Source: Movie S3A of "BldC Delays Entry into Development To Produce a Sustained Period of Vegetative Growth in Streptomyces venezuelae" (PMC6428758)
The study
Streptomyces are filamentous bacteria that grow as vegetative hyphae and can later form spores. The authors delete bldC, which encodes a small DNA-binding protein, and compare the growth and development of wild type, mutant and complemented mutant, alongside studies of the genes BldC binds and controls.

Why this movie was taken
It shows the complemented strain, a bldC deletion mutant carrying one copy of bldC under its native promoter at another chromosomal site, for comparison with wild type and mutant. Cells grow in liquid MYM medium in a microfluidic system. The strain carries FtsZ-YPet (a fluorescent cell-division protein), but this file is the single-panel, greyscale DIC channel, so no fluorescence is shown; the YFP channel is a separate movie. One image every 30 min, 41 frames; printed clock (h:min) runs from 01:00 to 21:00. No scale bar in the frames. The fixed, repeated shapes in the field are not identified in the paper.

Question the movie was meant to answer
How does this strain grow and change in form over time, and when do any changes occur?

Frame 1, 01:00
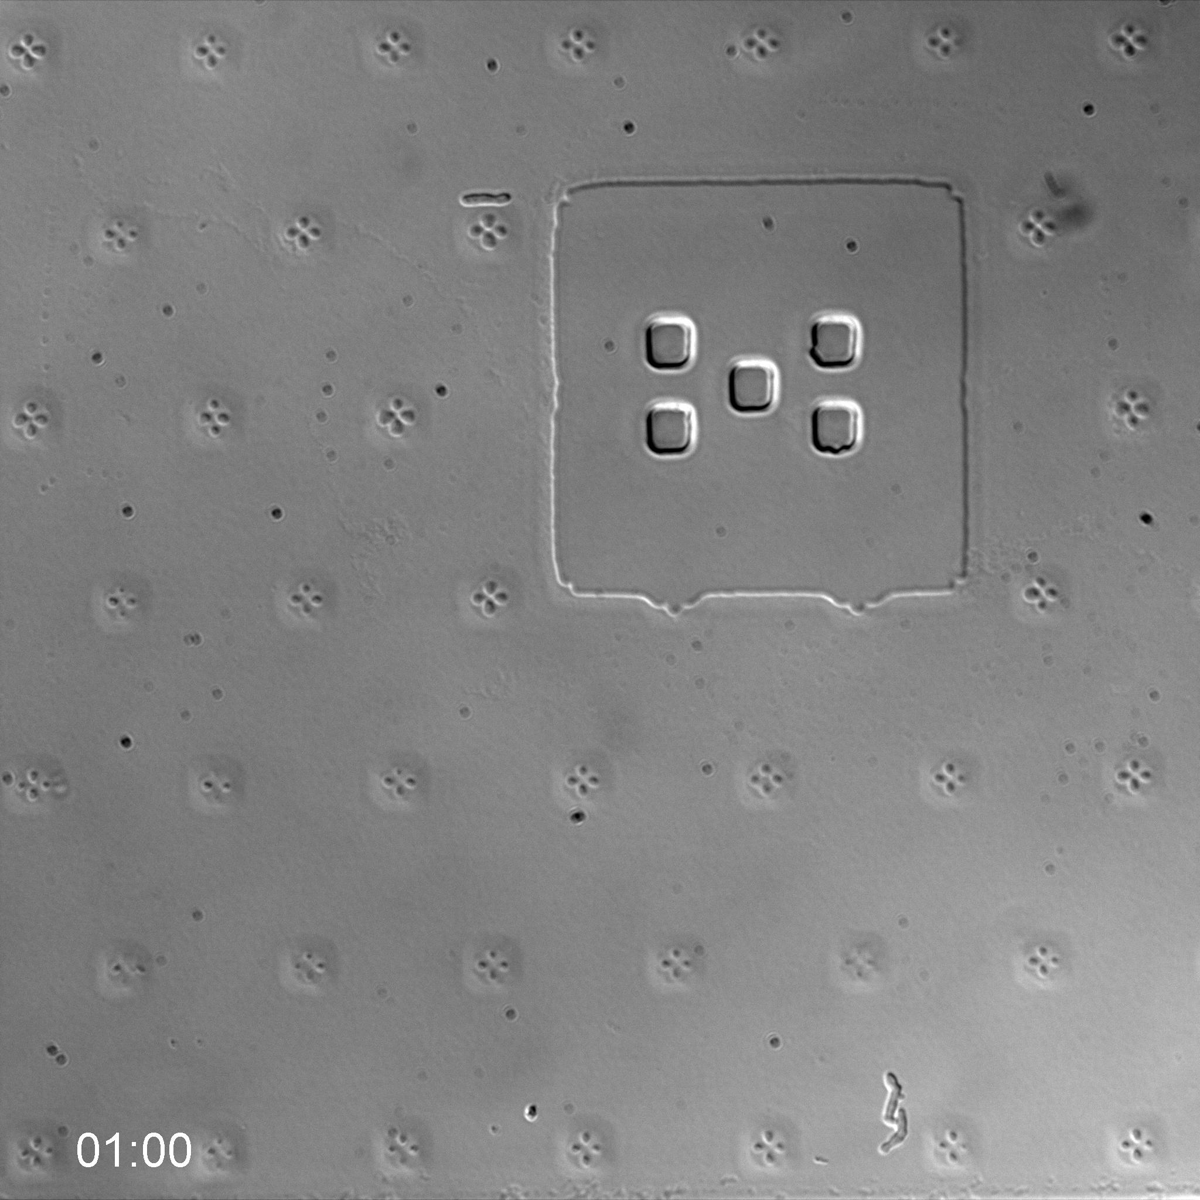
Streptomyces venezuelae is a filamentous bacterium whose hyphae elongate by inserting new wall at their tips, where DivIVA-based complexes direct synthesis, and spread by branching from the lateral wall. In vegetative hyphae, FtsZ builds only occasional cross-walls, so a filament stays a chain of long, multigenomic compartments. In other work, this species also sporulates in liquid: growth stops, FtsZ assembles ladders of rings, and regularly spaced septa cut hyphae into spores. Regulators of the Bld family help govern entry into that program. Here bldC has been deleted and one copy returned under its native promoter, so the strain tests whether BldC alone accounts for any change in the mutant's growth or timing. DIC shows the form of the cells but not FtsZ.

At 01:00 the population is sparse and at the very start of vegetative growth. One short, straight rod lies beside the large square, and a longer, kinked filament, perhaps with a branch or overlapping pieces, lies near the lower edge; both are probably germlings or hyphal fragments. No mycelium or spore chain is present. Some of the small, round, dark bodies could be ungerminated spores, but only outgrowth would show that. The fixed, repeated shapes are probably part of the chamber.

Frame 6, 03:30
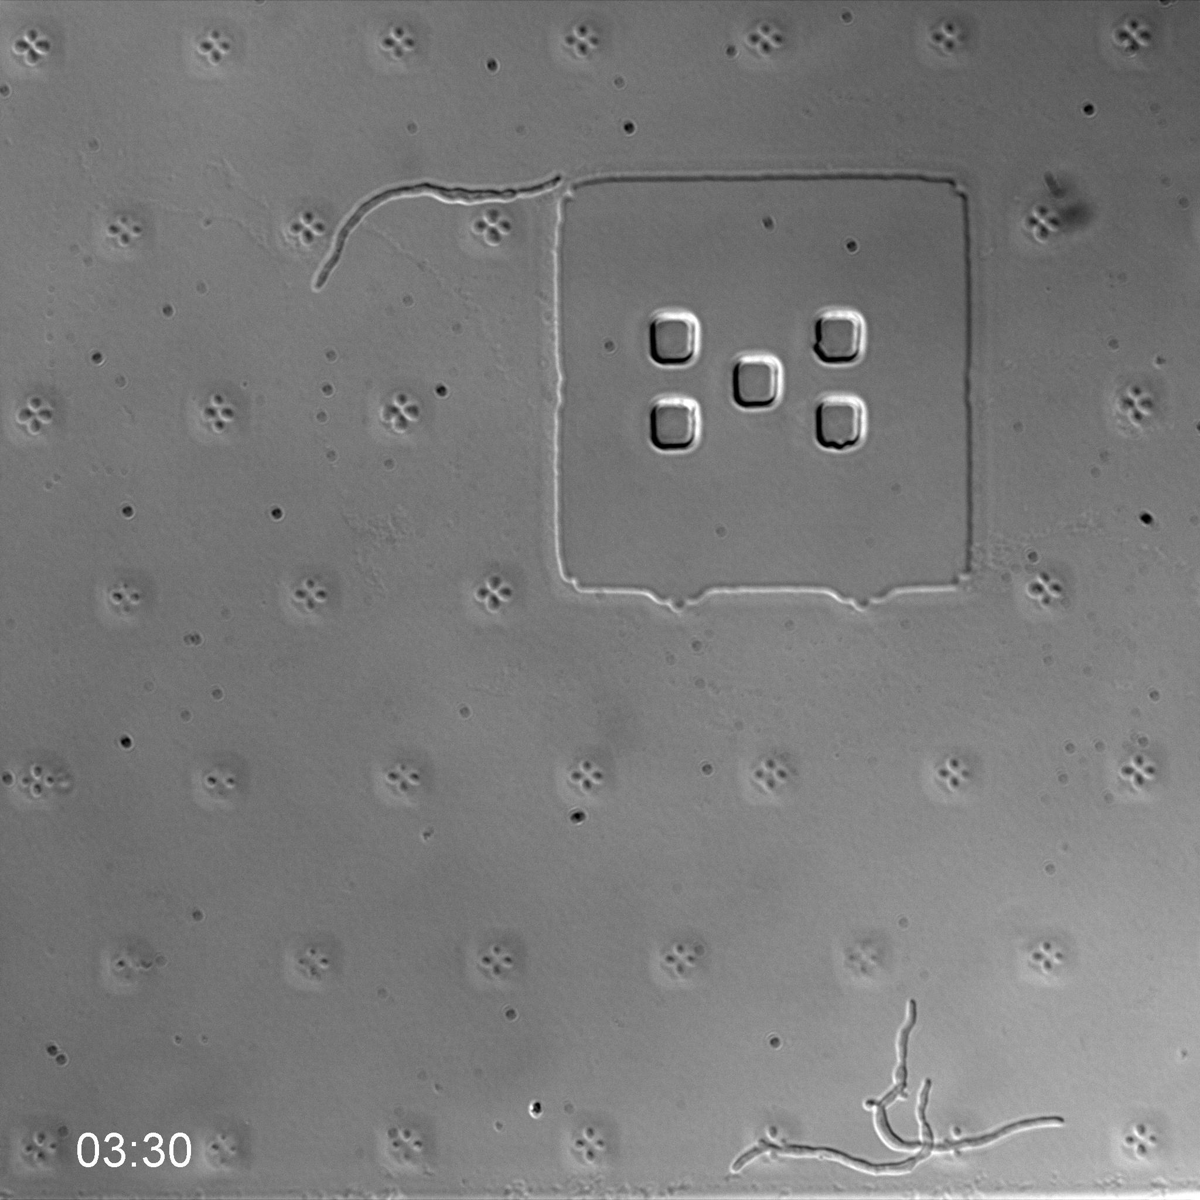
Both founding colonies are viable and now in fast vegetative growth. The hypha beside the large square extends from a short rod to a curved filament about six times as long in 2.5 h, with no clear branch. Its far end does nearly all the early growth. The end nearest the square hardly advances until about 02:30, then extends too, so growth is first mostly one-ended and later two-ended. The second pole has probably only then built an active DivIVA-based tip complex. Each half-hour adds more length than the last, probably because a longer hypha makes more precursors to supply its tips.

The kinked lower filament opens out and now looks like two short filaments lying across each other, each growing from both poles. The hooked one sends out a long leftward arm from 01:30; its other end, a short upright stub since 01:00, hardly moves until 02:30 and then becomes the shorter upward arm. The upper one bows down against the hook, and its lower end passes beneath it and appears as the rightward arm by 03:00, while its swollen top starts to extend. The several arms are thus probably existing poles waking in turn rather than lateral branches. The small round bodies show no outgrowth, so they are less likely to be viable spores. Neither colony shows spore-like segmentation.

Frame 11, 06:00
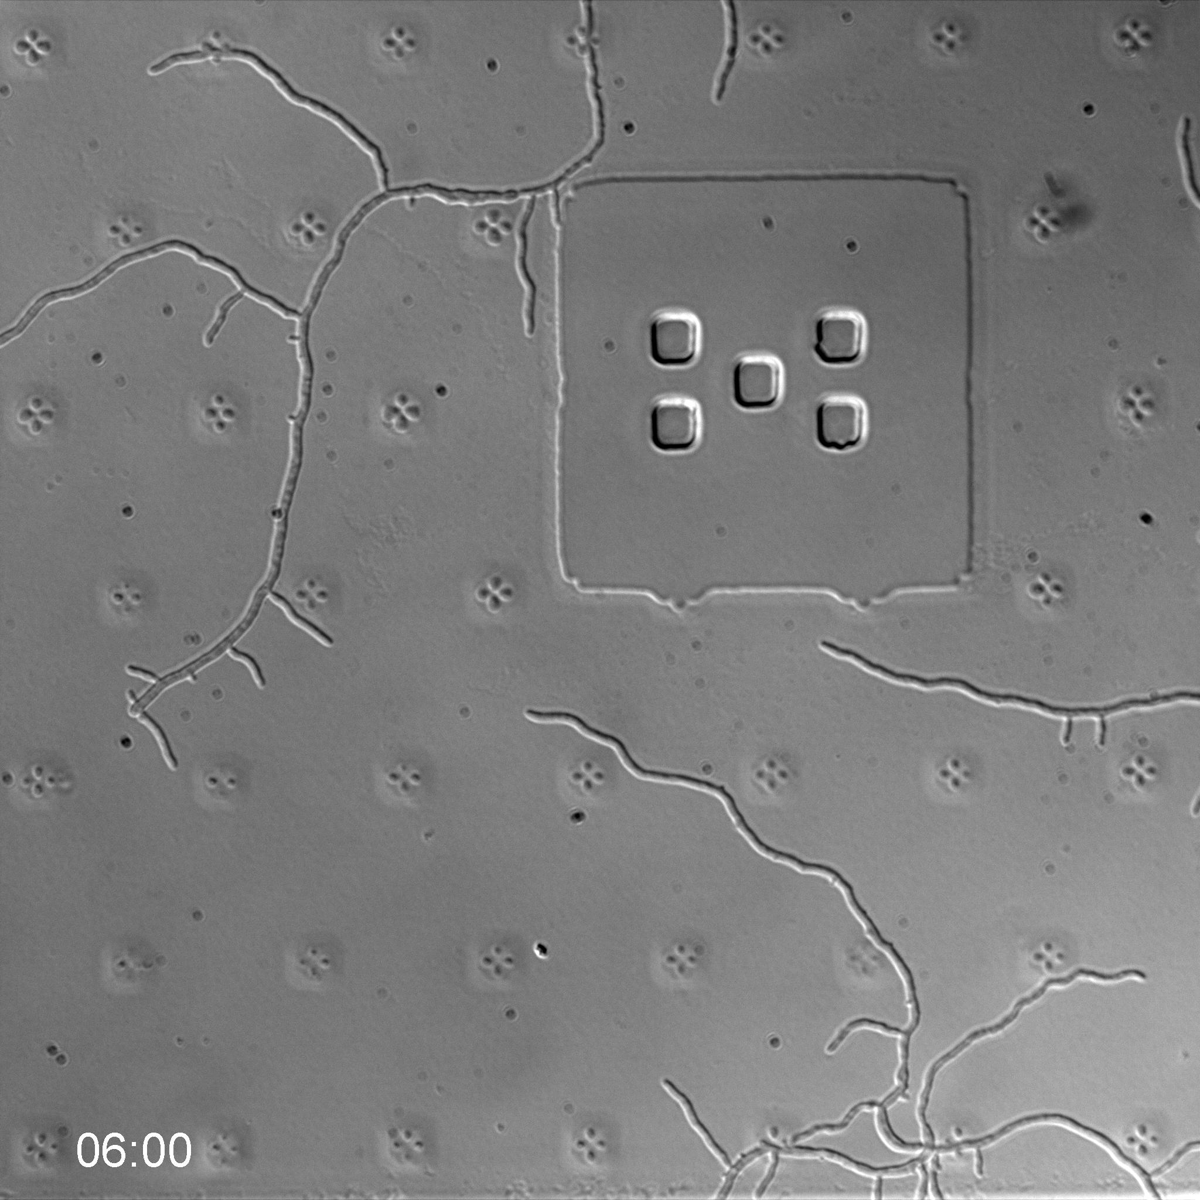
The colonies have moved from simple tip extension to branching vegetative mycelium, which multiplies growing points and helps explain the rapid gain in biomass. The hypha beside the square first elongates at both ends, then buds from older lateral wall at 04:30. Those branches now extend as hyphae, and one has branched itself. New DivIVA foci probably form at such sites.

Its lower tip behaves differently: it advances quickly until 05:30, then hardly moves, while several branches emerge on or just behind it within the next half-hour. The old apical complex probably disassembled and seeded new ones. In S. coelicolor, the kinase AfsK can drive such a switch by phosphorylating DivIVA, though a physical obstacle could also stop a tip.

Arrest is local: the lower colony's long arm keeps extending at a slightly rising rate, with its branch far behind the apex. Hyphae also enter from outside the field, one from 04:30. No spore-like segmentation appears, so growth is still vegetative.

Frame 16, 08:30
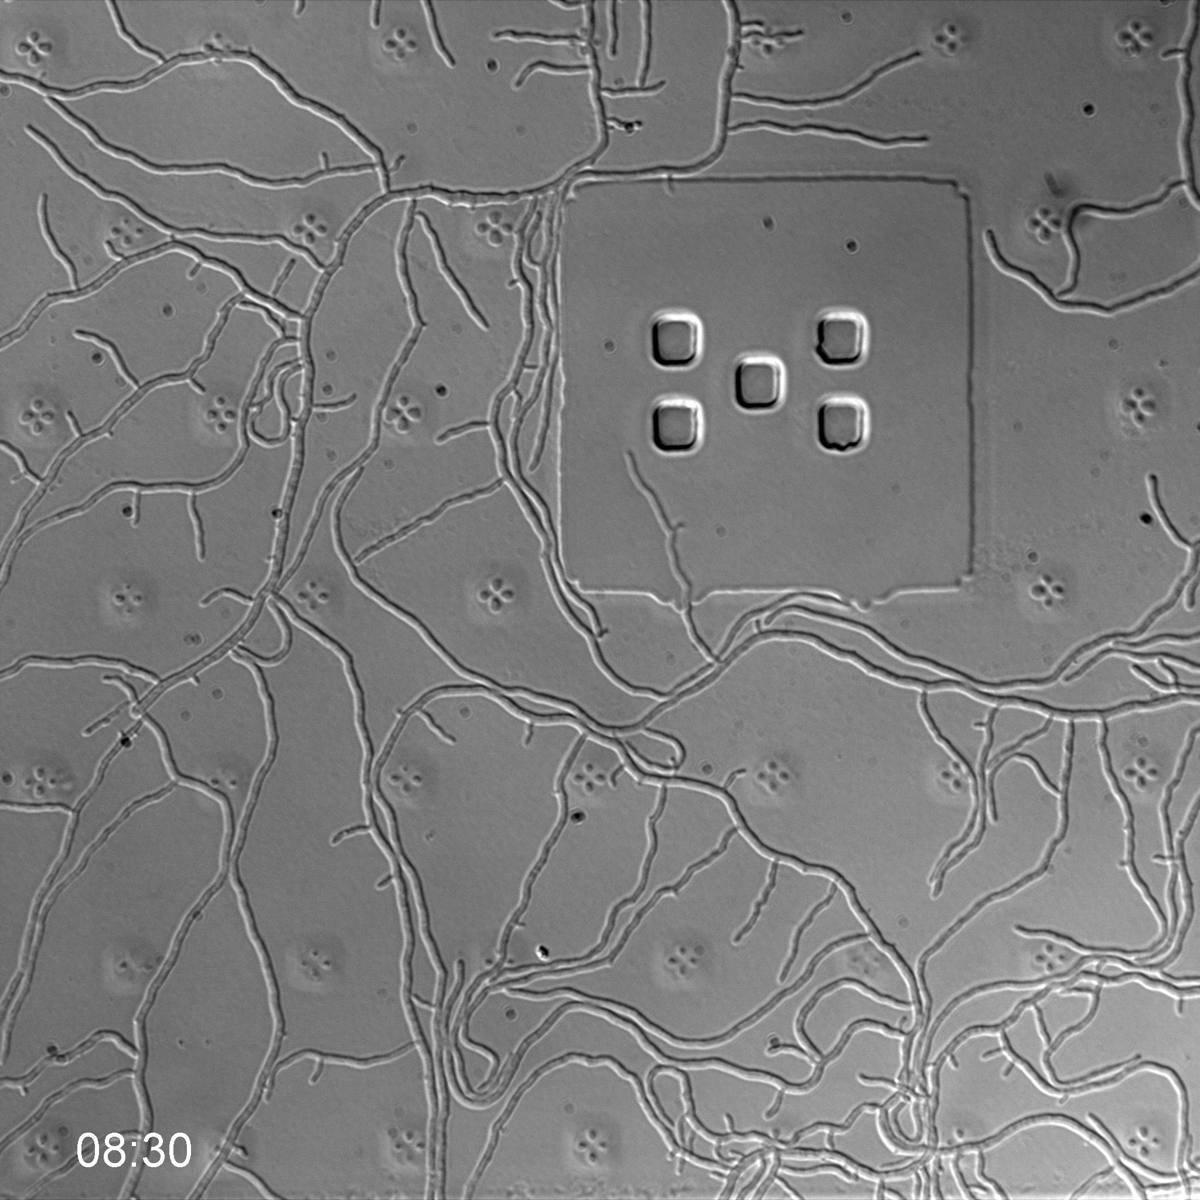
The mycelium still grows mainly by multiplying tips, but the first hyphae now appear to be leaving vegetative growth. Branches budded by 06:00 become long leading hyphae and branch in turn, while the lower colony's long arm puts out a row of new laterals between 06:30 and 07:30. Most leading tips advance at a roughly steady rate after 06:30, so the near-filling of the field comes chiefly from more growing points, probably each with its own DivIVA complex, plus hyphae entering from outside.

The hypha curving in beyond the square's upper corner differs: its tip advances quickly until 08:00, then hardly moves by 08:30, though it stays smooth. The companion FtsZ-YPet movie of this field shows rows of FtsZ rings along it and along hyphae of the lower tangle at 08:30. In other work on this species, Z-rings become clear just as sporulating tips stop [PMC4852455], so a few hyphae are probably starting sporulation septation before DIC can show it.

From about 07:00 the separate colonies meet. Their hyphae turn and run side by side, some bending into hairpins, and contact stops few of the tips. Touching walls probably just deflect the apex in this shallow chamber; nothing shows fusion.

At the arrested lower tip, a hypha emerges by 06:30 in roughly the old direction and grows past the dark body just ahead, which weakens the idea that an obstacle stopped it.

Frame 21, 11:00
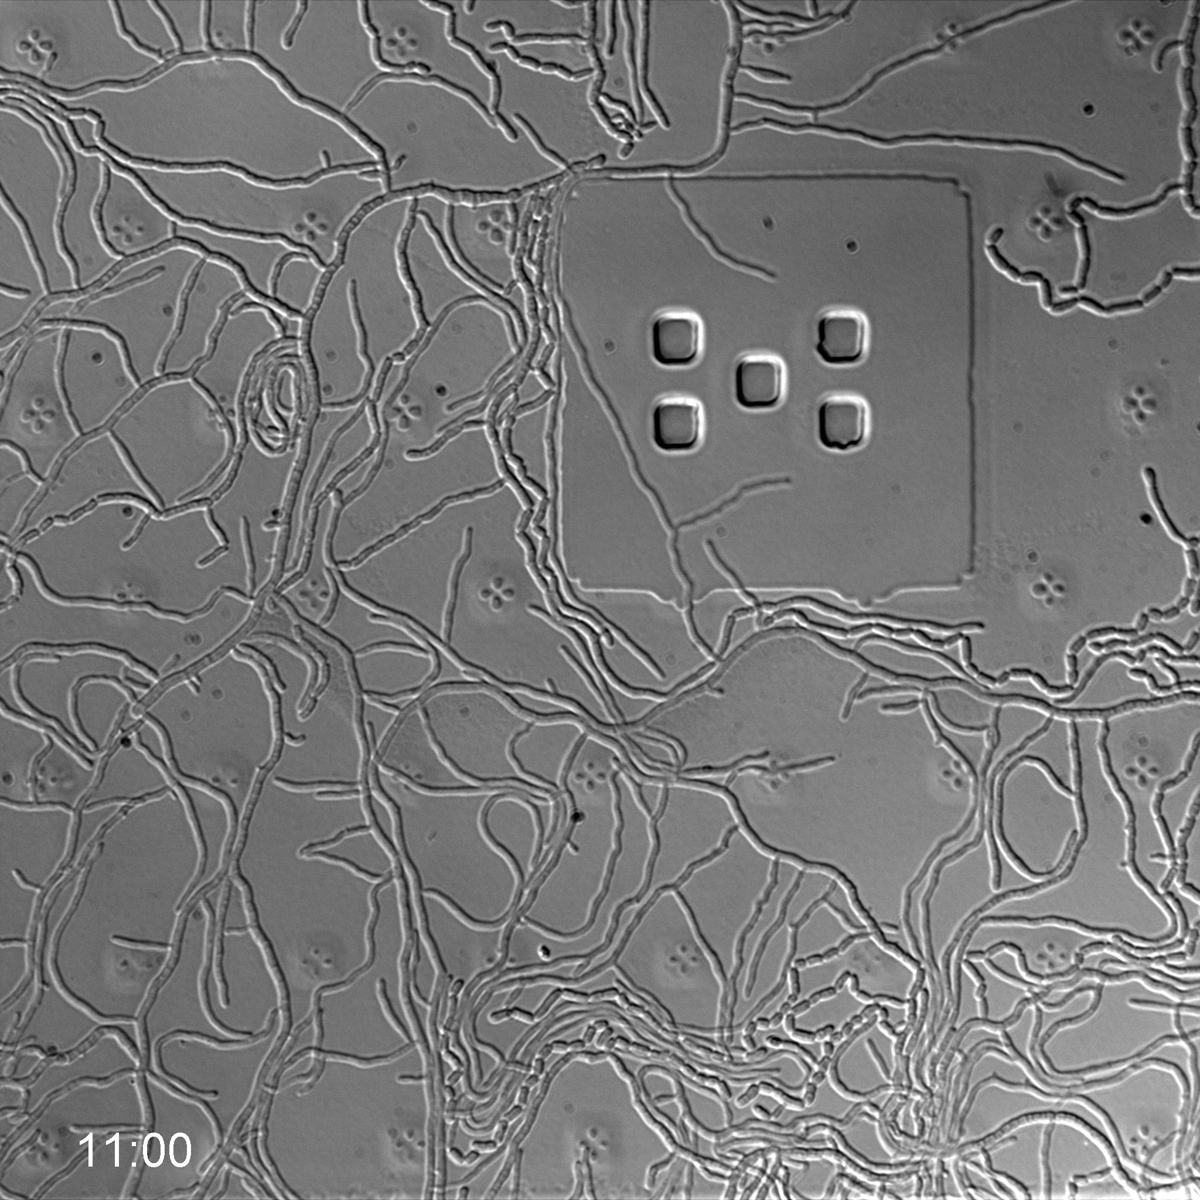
Part of the mycelium is leaving vegetative growth and beginning what looks like sporulation, while neighbouring hyphae still extend. The looping hypha beyond the square's upper corner shows the order: its tip is already nearly still at 08:30, a first gap interrupts it at 09:30, it is jointed along its length by 10:00, and it changes little by 11:00. The lower tangle follows at 10:30–11:00, as do hyphae near the right margin and beside the square, many turning zigzag. The joints probably mark septa where adjoining compartments part and bend. Many segments are longer than wide, so they are not clearly mature spores, but sparse vegetative cross-walls alone are an unlikely cause: the companion FtsZ-YPet movie shows bright, closely spaced ladders in these same hyphae at 09:30, before most are jointed. In other work, about 2.5 h separates growth arrest from spore separation in this species [PMC4852455]; here about two hours separate tip arrest from jointing.

The switch is local: branches inside the square and a long hypha above it continue growing. Some older trunks stay unsegmented and become faint and granular from about 10:00, possibly through lysis. With BldC restored, visible differentiation thus begins at 09:30–10:00, after extensive branching.

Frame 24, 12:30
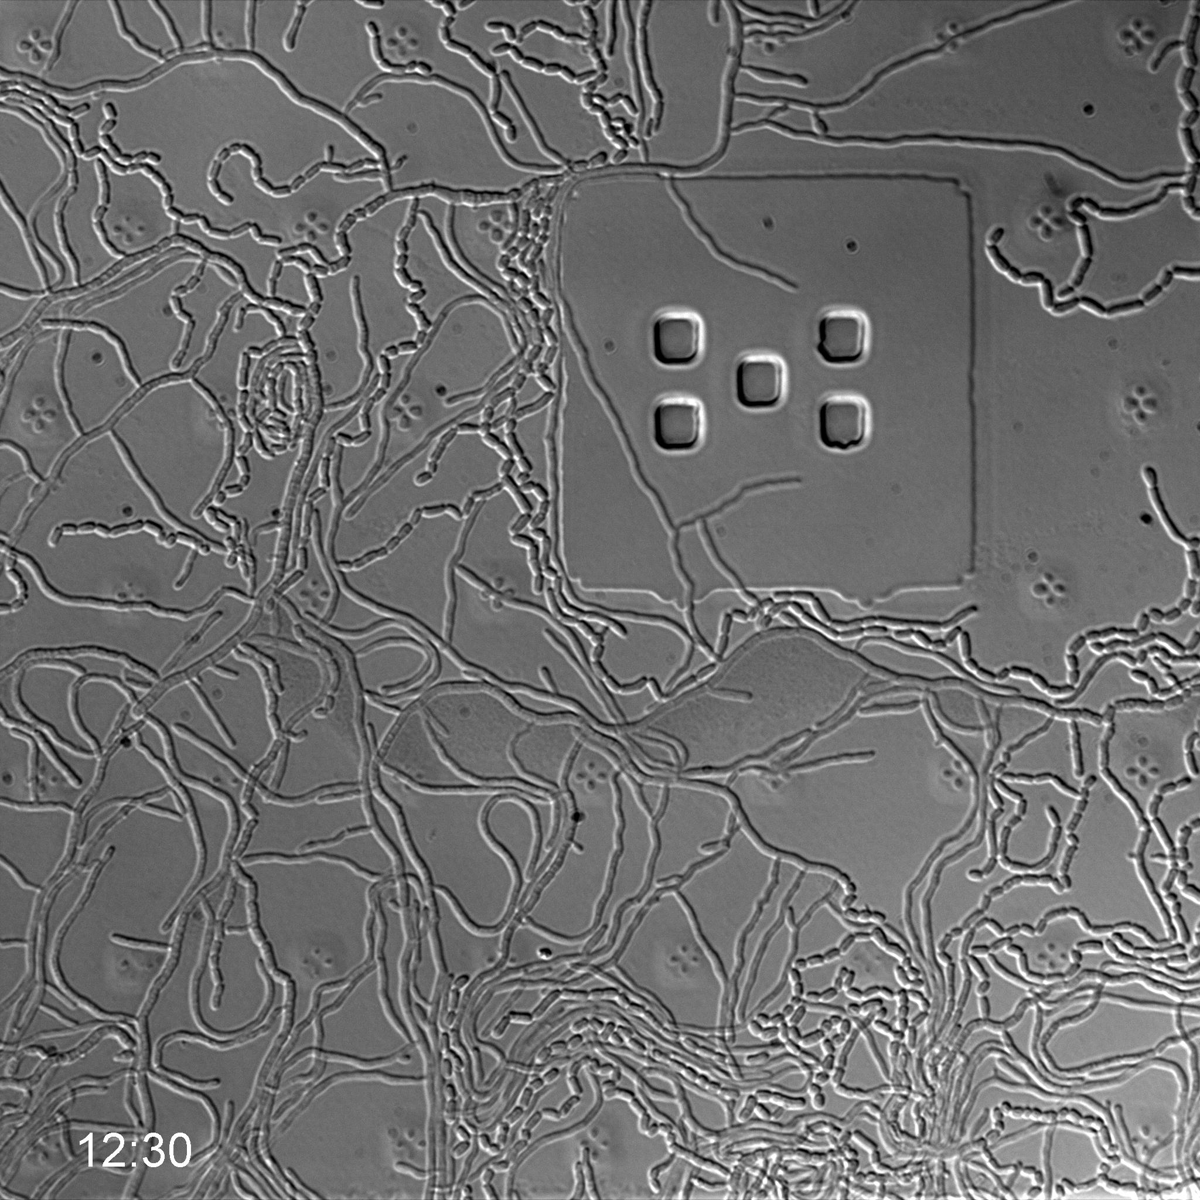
Sporulation-like segmentation now spreads through much of the mycelium, and each hypha converts quickly. The looped hypha right of the lower centre is smooth at 11:30, angular by 12:00 and a broken, jointed chain by 12:30, with joints appearing along much of its length rather than creeping back from the tip. That fits a ladder of FtsZ rings closing at similar times; the compartments then probably round up and part, so the chain folds.

In the lower tangle, many segments are now shorter and more beaded, which strengthens the case for sporulation over breakage at sparse vegetative cross-walls, though longer pieces remain. An older, thick hypha left of the square also becomes jointed, so the fate is not limited to young branches.

Commitment remains local: many lower-left hyphae stay smooth, and tips inside the square still creep forward. Granular pockets between older trunks become clearer, possibly lysed material, but DIC cannot identify it.

